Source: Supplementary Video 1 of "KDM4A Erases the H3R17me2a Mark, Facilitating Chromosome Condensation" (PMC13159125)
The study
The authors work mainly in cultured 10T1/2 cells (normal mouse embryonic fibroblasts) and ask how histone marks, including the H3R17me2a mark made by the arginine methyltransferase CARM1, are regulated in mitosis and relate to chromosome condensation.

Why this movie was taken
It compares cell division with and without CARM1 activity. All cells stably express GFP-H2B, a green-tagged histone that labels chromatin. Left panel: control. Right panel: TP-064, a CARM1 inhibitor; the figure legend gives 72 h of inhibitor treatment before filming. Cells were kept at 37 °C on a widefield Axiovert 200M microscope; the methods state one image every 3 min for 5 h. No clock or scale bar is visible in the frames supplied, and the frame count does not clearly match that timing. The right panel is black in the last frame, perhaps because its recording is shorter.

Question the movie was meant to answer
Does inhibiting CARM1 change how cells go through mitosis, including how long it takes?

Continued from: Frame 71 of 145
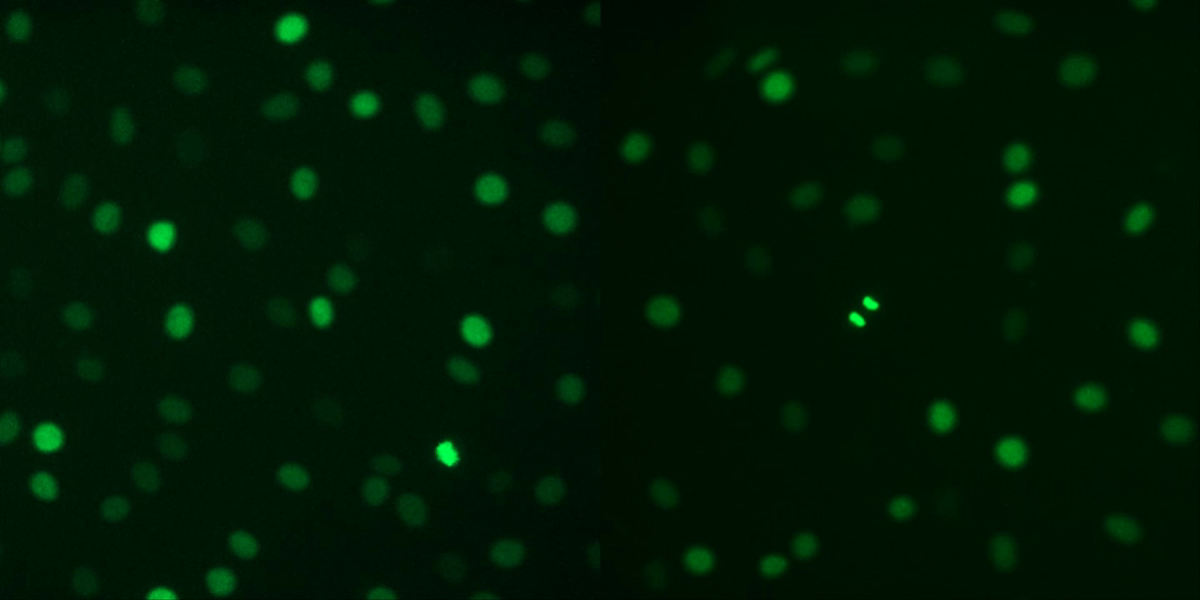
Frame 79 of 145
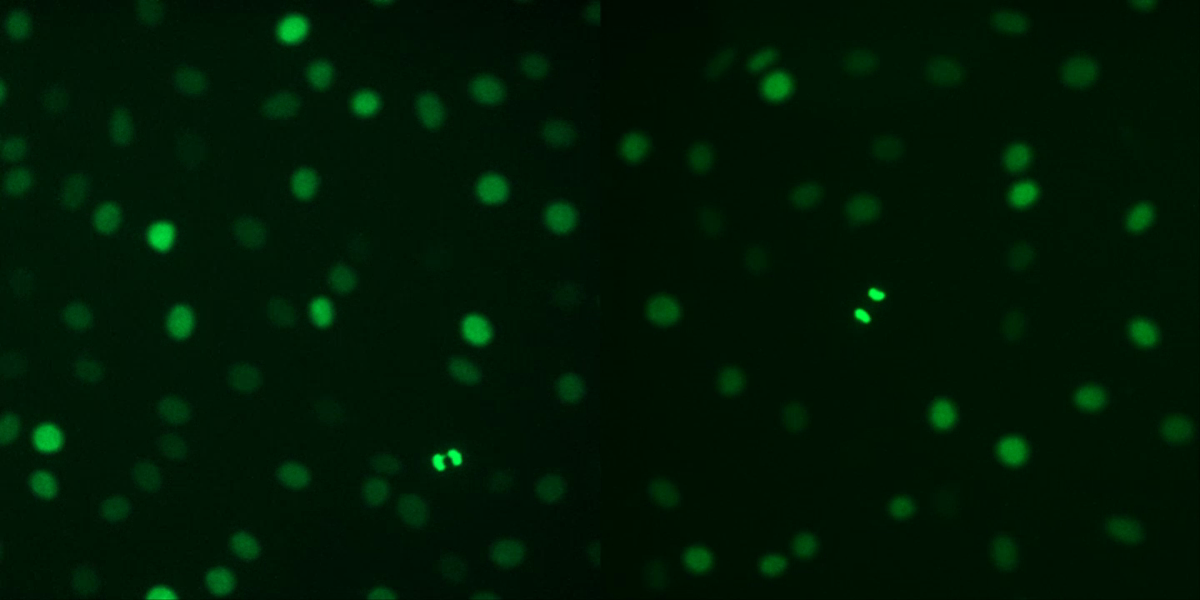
The control cell has now entered anaphase, about 24 frames (four acquired images) after the CARM1-inhibited cell. By frame 74 its chromosomes had drawn in their last visible arms, forming a smoother, compact mass with a cleft at one edge. That is probably a tightly aligned plate, although the cleft could mark sisters just beginning to part. The mass holds until frame 78, then by frame 79 becomes two separate, curved sets, the result expected once separase has cut cohesin. A thin strand of chromatin still joins the sets at one edge. Long arms of chromosomes whose centromeres have already moved poleward would give this, as would a bridge of incompletely resolved sisters.

The inhibited cell's sets move farther apart in two steps, by about a fifth in all. They keep their size and brightness, and one becomes more curved, fitting continuing anaphase without decondensation; they showed no such strand.

From apparent envelope breakdown, the control took ten acquired images to separate its sisters and the inhibited cell six, or 30 versus 18 min at 3 min per image. That is consistent with TP-064 shortening prometaphase–metaphase, but one cell per condition cannot exclude ordinary variation.

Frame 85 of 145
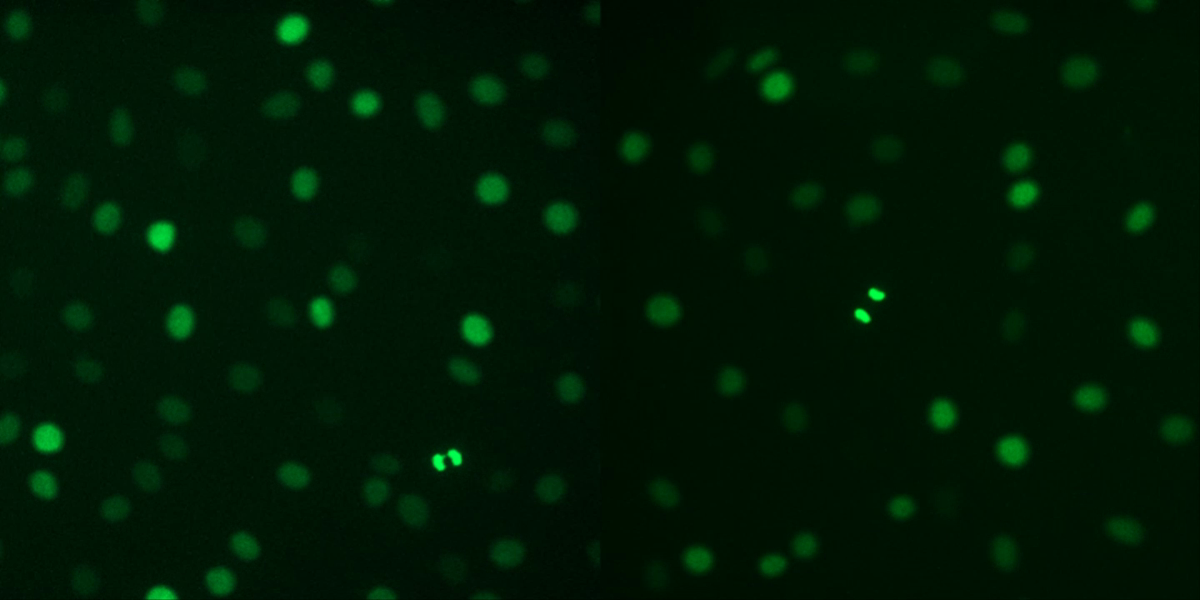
Neither dividing cell progressed visibly: the control stays in early-to-mid anaphase, with the thin strand still joining its two curved sets at one edge, and the CARM1-inhibited cell stays in mid-to-late anaphase. The control's sets keep the same close spacing from frame 79 to 85, and the inhibited cell's compact bars stay farther apart and equally bright. All other nuclei remain in interphase.

A true pause would be surprising in the control. In other mammalian cells, anaphase chromosomes move at roughly a micrometre per minute, and once cohesin is cut, sister separation normally runs on without stopping. A freshly split pair that holds its spacing is therefore better explained by one acquired image being repeated than by a stalled spindle, and the strand cannot be called persistent from one image.

The inhibited cell's chromatin shows no sign of swelling or softening, so decondensation and nuclear reassembly are still not evident. Its lead over the control is unchanged, and this interval adds nothing for or against an effect of TP-064 on timing.

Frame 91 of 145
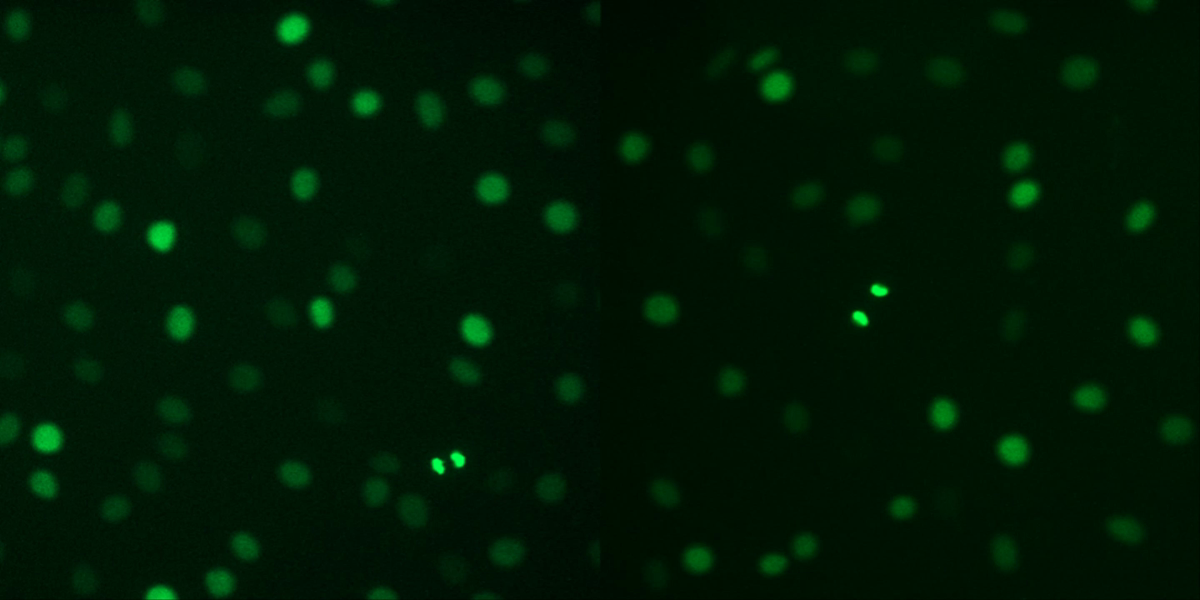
Both dividing cells are still moving their sister chromosome sets apart. The control is in mid-anaphase: its sets lie about a fifth farther apart at frame 86. The strand that joined them has parted, leaving only a small nub on one set, so it was more likely a trailing pair of arms, or a bridge that resolved within one acquired image, than a lasting failure to segregate. The CARM1-inhibited cell's sets gain about a third in distance at the same step, and the bars tilt away from parallel. Nothing then moves through frame 91, again fitting one new acquired image.

Continued spindle elongation could drive the inhibited cell's larger step. The tilting could instead mean that a cleavage furrow is pinching and the daughters are moving apart, as in other cells in telophase, but the membrane is unlabelled.

Both cells' chromatin stays bright and compact, with no clear decondensation. Segregation therefore goes to completion with and without TP-064, and the inhibited cell remains ahead. All other nuclei stay in interphase.

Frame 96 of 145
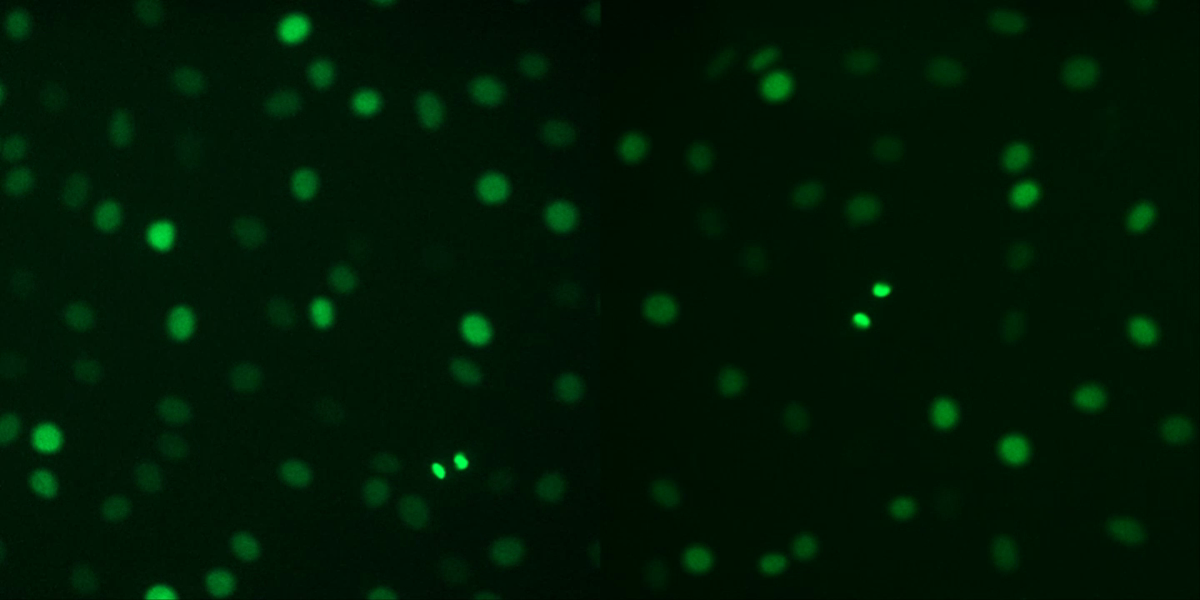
The control cell is still pulling its sister chromosomes apart in mid-to-late anaphase, while the CARM1-inhibited cell is probably passing into telophase. At frame 92 the control's two sets move about 14% farther apart. The nub left by the earlier strand has been drawn in, and that set becomes a smooth oval, as expected when chromosome arms gather close behind their centromeres near the poles. The inhibited cell's sets gain only about 8% in distance at the same step but become rounder, smoother and slightly larger ovals.

In other cells, falling CDK1 activity and returning phosphatase activity let membranes and lamina reassemble around each set, and barrier-to-autointegration factor helps hold the chromosomes together as one mass. Such rounding would fit that stage, but neither envelope nor cytokinesis is visible, and clear decondensation is not yet evident.

Both cells then hold still through frame 96. The inhibited cell keeps its lead, and no chromatin now spans the gap in either.

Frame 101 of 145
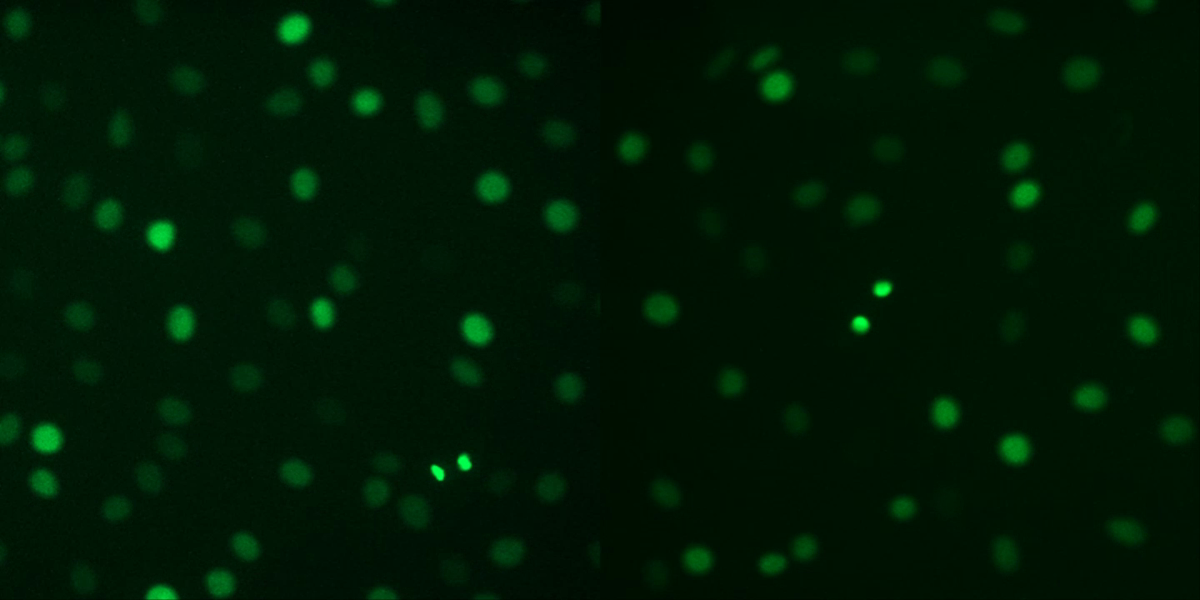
The CARM1-inhibited cell is probably in telophase, while the control is in late anaphase, and both are still separating their daughter chromosome sets. At frame 97 the inhibited cell's sets move about 15% farther apart. They also become nearly round and cover about 9% more area, with fewer of their brightest points, as they would if the chromatin were starting to swell inside re-forming envelopes. Neighbouring nuclei keep their sharpness, so a change of focus across the field is not the cause, though these two sets could have turned or risen on their own. They stay far brighter and smaller than interphase nuclei.

The control's sets gain about a fifth in distance at the same step but remain narrow and compact. In other cells, sliding of antiparallel midzone microtubules by kinesins and cortical pulling on astral microtubules drive this late separation, and movement of the daughter cells adds to it; these are unlabelled here.

Both cells then hold still through frame 101. Neither shows a bridge or laggard at this stage, and the inhibited cell's lead persists.

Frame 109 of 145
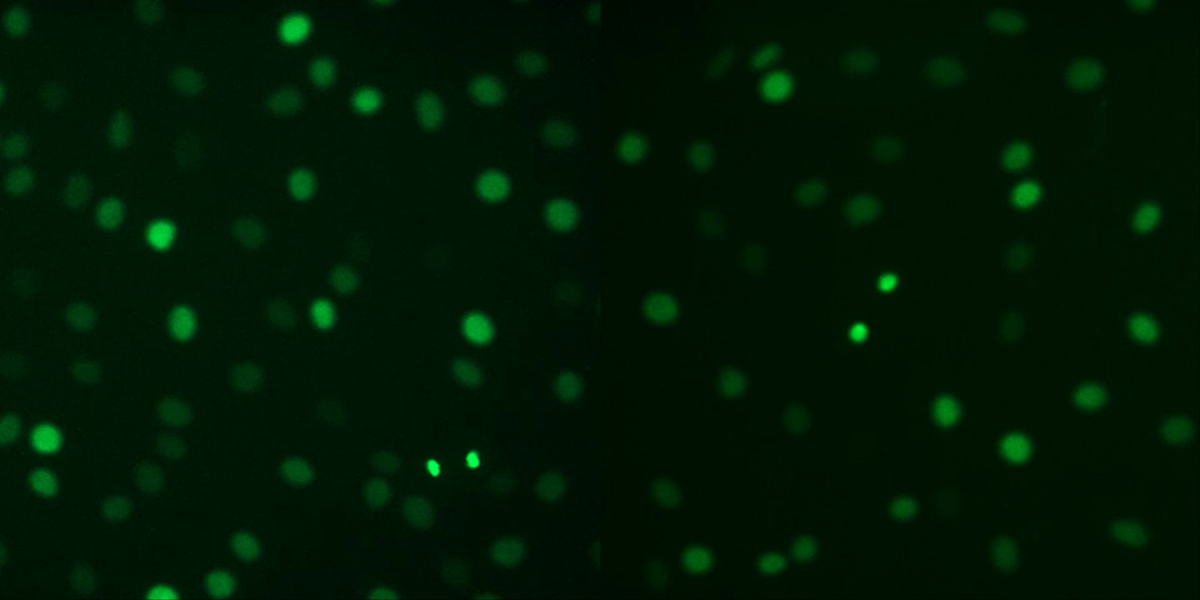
The CARM1-inhibited cell's daughters are probably beginning to decondense their chromatin, while both dividing cells keep moving their chromosome sets apart. In two steps (by frame 104 and again at frame 109) the distance between sets grows by about 40% in each cell, and the control is now probably entering telophase. The inhibited cell's sets lie about two interphase nuclear lengths apart, far enough that spindle elongation alone becomes a less likely explanation. Its daughters are probably moving apart as they reattach and spread after furrowing, as fibroblasts commonly do, though membrane and midbody are unlabelled.

The inhibited cell's chromatin now dims as it spreads: each set covers about 13% more area than at frame 101, its brightest points fade for the first time since metaphase, and its rim softens. Neighbouring nuclei do not change, so this is not bleaching or a shift of focus across the field, although the daughters alone could have moved out of the focal plane. In other cells, nuclear import through re-forming pores helps drive such swelling. The sets remain smaller and brighter than interphase nuclei.

The control's sets stay compact and fully bright, with their axis turned slightly. Continued separation says nothing new about time to anaphase.

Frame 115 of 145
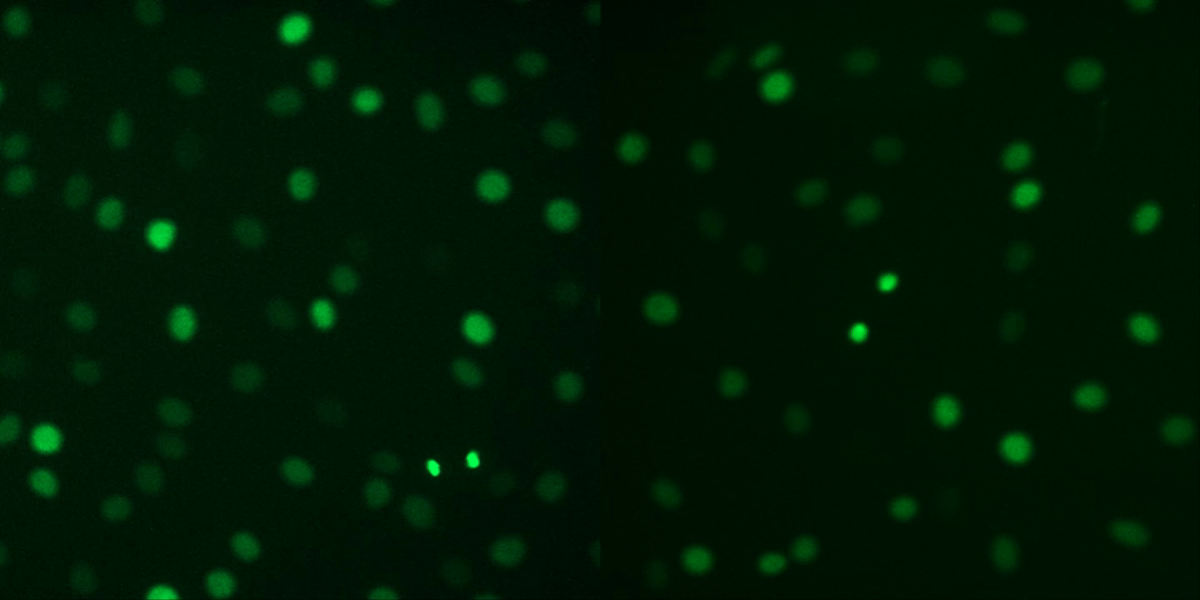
Neither dividing cell progressed visibly. The CARM1-inhibited cell remains probably in telophase and the control in late anaphase or early telophase, with each pair of daughter chromosome sets holding its spacing and orientation from frame 109 to 115. All other nuclei stay in interphase. Because both cells stop together straight after a clear separation step, a repeated acquired image is again more likely than a shared biological pause.

The inhibited cell's sets keep the softer, dimmer look they had gained by frame 109, and the control's sets keep their sharp, compact form. In both cells the chromatin is still smaller and brighter than in interphase. In other cells, losing that compaction requires chromosomal proteins to be dephosphorylated and nuclear import to resume through the rebuilt envelope. How soon after its own anaphase the control begins to swell is therefore the next event to compare, while the difference in time to anaphase is unchanged and still rests on one cell per condition.

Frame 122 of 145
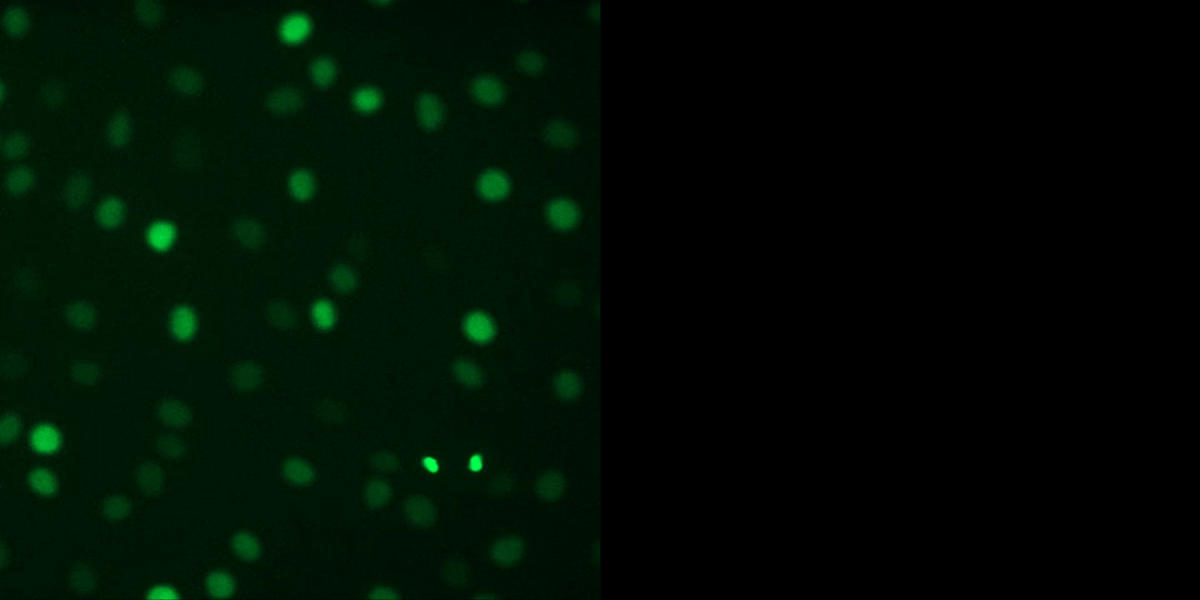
The CARM1-inhibited cell's recording ends with its daughters probably in telophase and decondensing, and the control's daughters are still moving apart. At frame 116 the inhibited pair's distance grows by roughly a tenth, mainly because one daughter shifts away. That uneven movement fits a daughter cell relocating better than symmetric spindle elongation, though the membrane is unlabelled. Both inhibited sets are a little larger, dimmer and softer than at frame 109. Since the start of anaphase their chromatin has spread to about one and a half times its smallest area, though it remains well short of an interphase nucleus, so the end of mitosis cannot be timed in this cell.

The control's sets also part in small steps at frames 116 and 122 and tilt relative to each other. They remain tightly packed and fully bright, consistent with early telophase.

The blank panel is the end of a clip, not a loss of chromatin. The inhibited clip shows eleven acquired images from anaphase on, and the control's clip is set to show eleven as well. Both were therefore probably trimmed at the same interval after anaphase, which makes the shorter clip reflect the same earlier anaphase rather than add independent evidence.

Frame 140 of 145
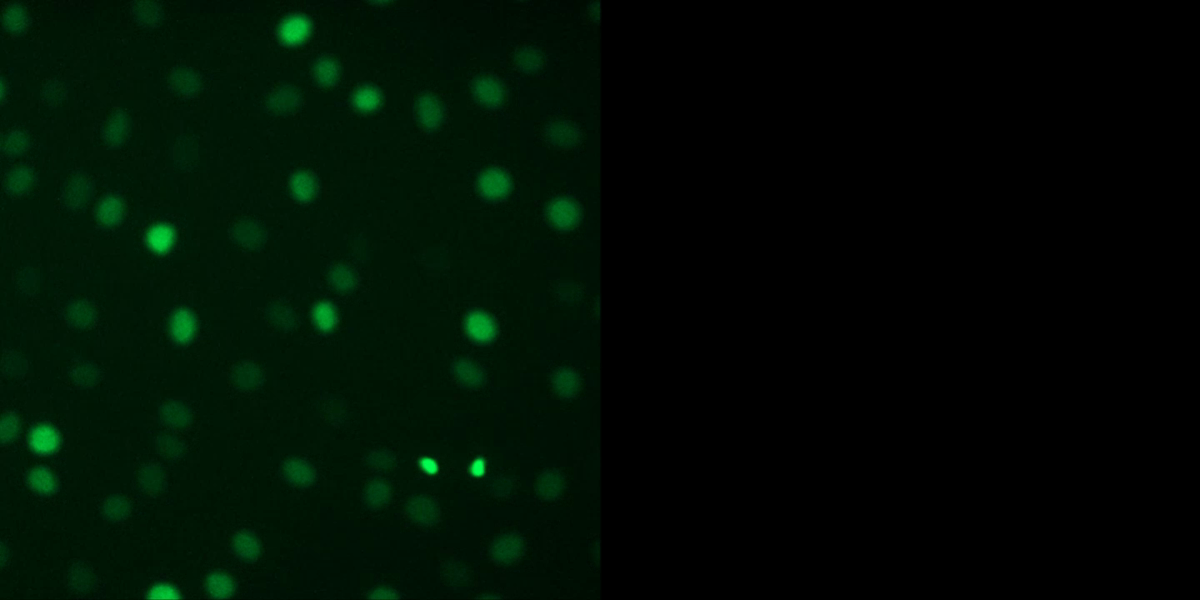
The control's daughters are probably in telophase, with their separation nearly spent and their chromatin starting to swell. The distance between the two chromosome sets widens by less than a tenth over 18 frames, compared with the larger steps just after anaphase. Spindle elongation is therefore probably finished, leaving small movements of the daughter cells, which may still be joined by a midbody that is unlabelled here.

One set turns slightly and the other becomes tapered. Together they cover about 15% more area than at frame 122 and their rims soften a little, which suggests early decondensation, although the whole control field has been drifting slowly out of focus. They remain far smaller and brighter than interphase nuclei.

Anaphase began ten acquired images ago, about 30 min at 3 min each. At the same interval the inhibited cell's daughters had spread farther and visibly dimmed, while these are still at the top of the brightness range. That could mean faster decondensation under TP-064, but the control cell carried more GFP-H2B, and clipping of its signal could hide an early dimming. No other control cell has entered mitosis.

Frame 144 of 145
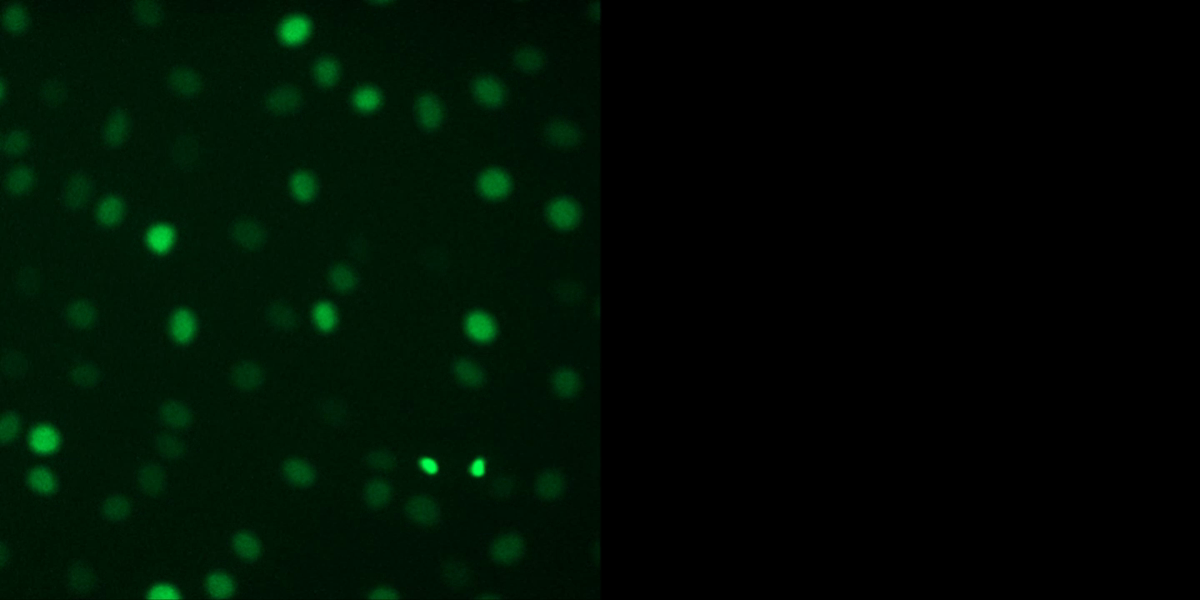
The control's daughters did not visibly progress: both chromosome sets keep their spacing, orientation and compact, bright form, and every other control nucleus stays in interphase. Over so few frames this is probably one repeated image, so it does not indicate arrest in telophase. The movie ends with the control's chromatin only slightly swollen and neither condition back to interphase, so total mitosis is untimed.

Both cells condensed, aligned and separated their chromosomes. A thin strand joined the control's sets at the start of anaphase and soon cleared, and none was seen under TP-064, so the inhibitor did not grossly impair segregation. They differ between apparent envelope breakdown and anaphase, six acquired images with TP-064 and ten in the control, with the control's chromosomes slower to gather into a plate. If the effect is real, kinetochores may attach sooner and silence the checkpoint earlier, perhaps because chromosomes condense differently without CARM1 activity; neither is measured here. The matching envelope breakdown frames may reflect how the clips were aligned. One cell per condition suggests faster mitosis but cannot establish it; many timed divisions are needed.

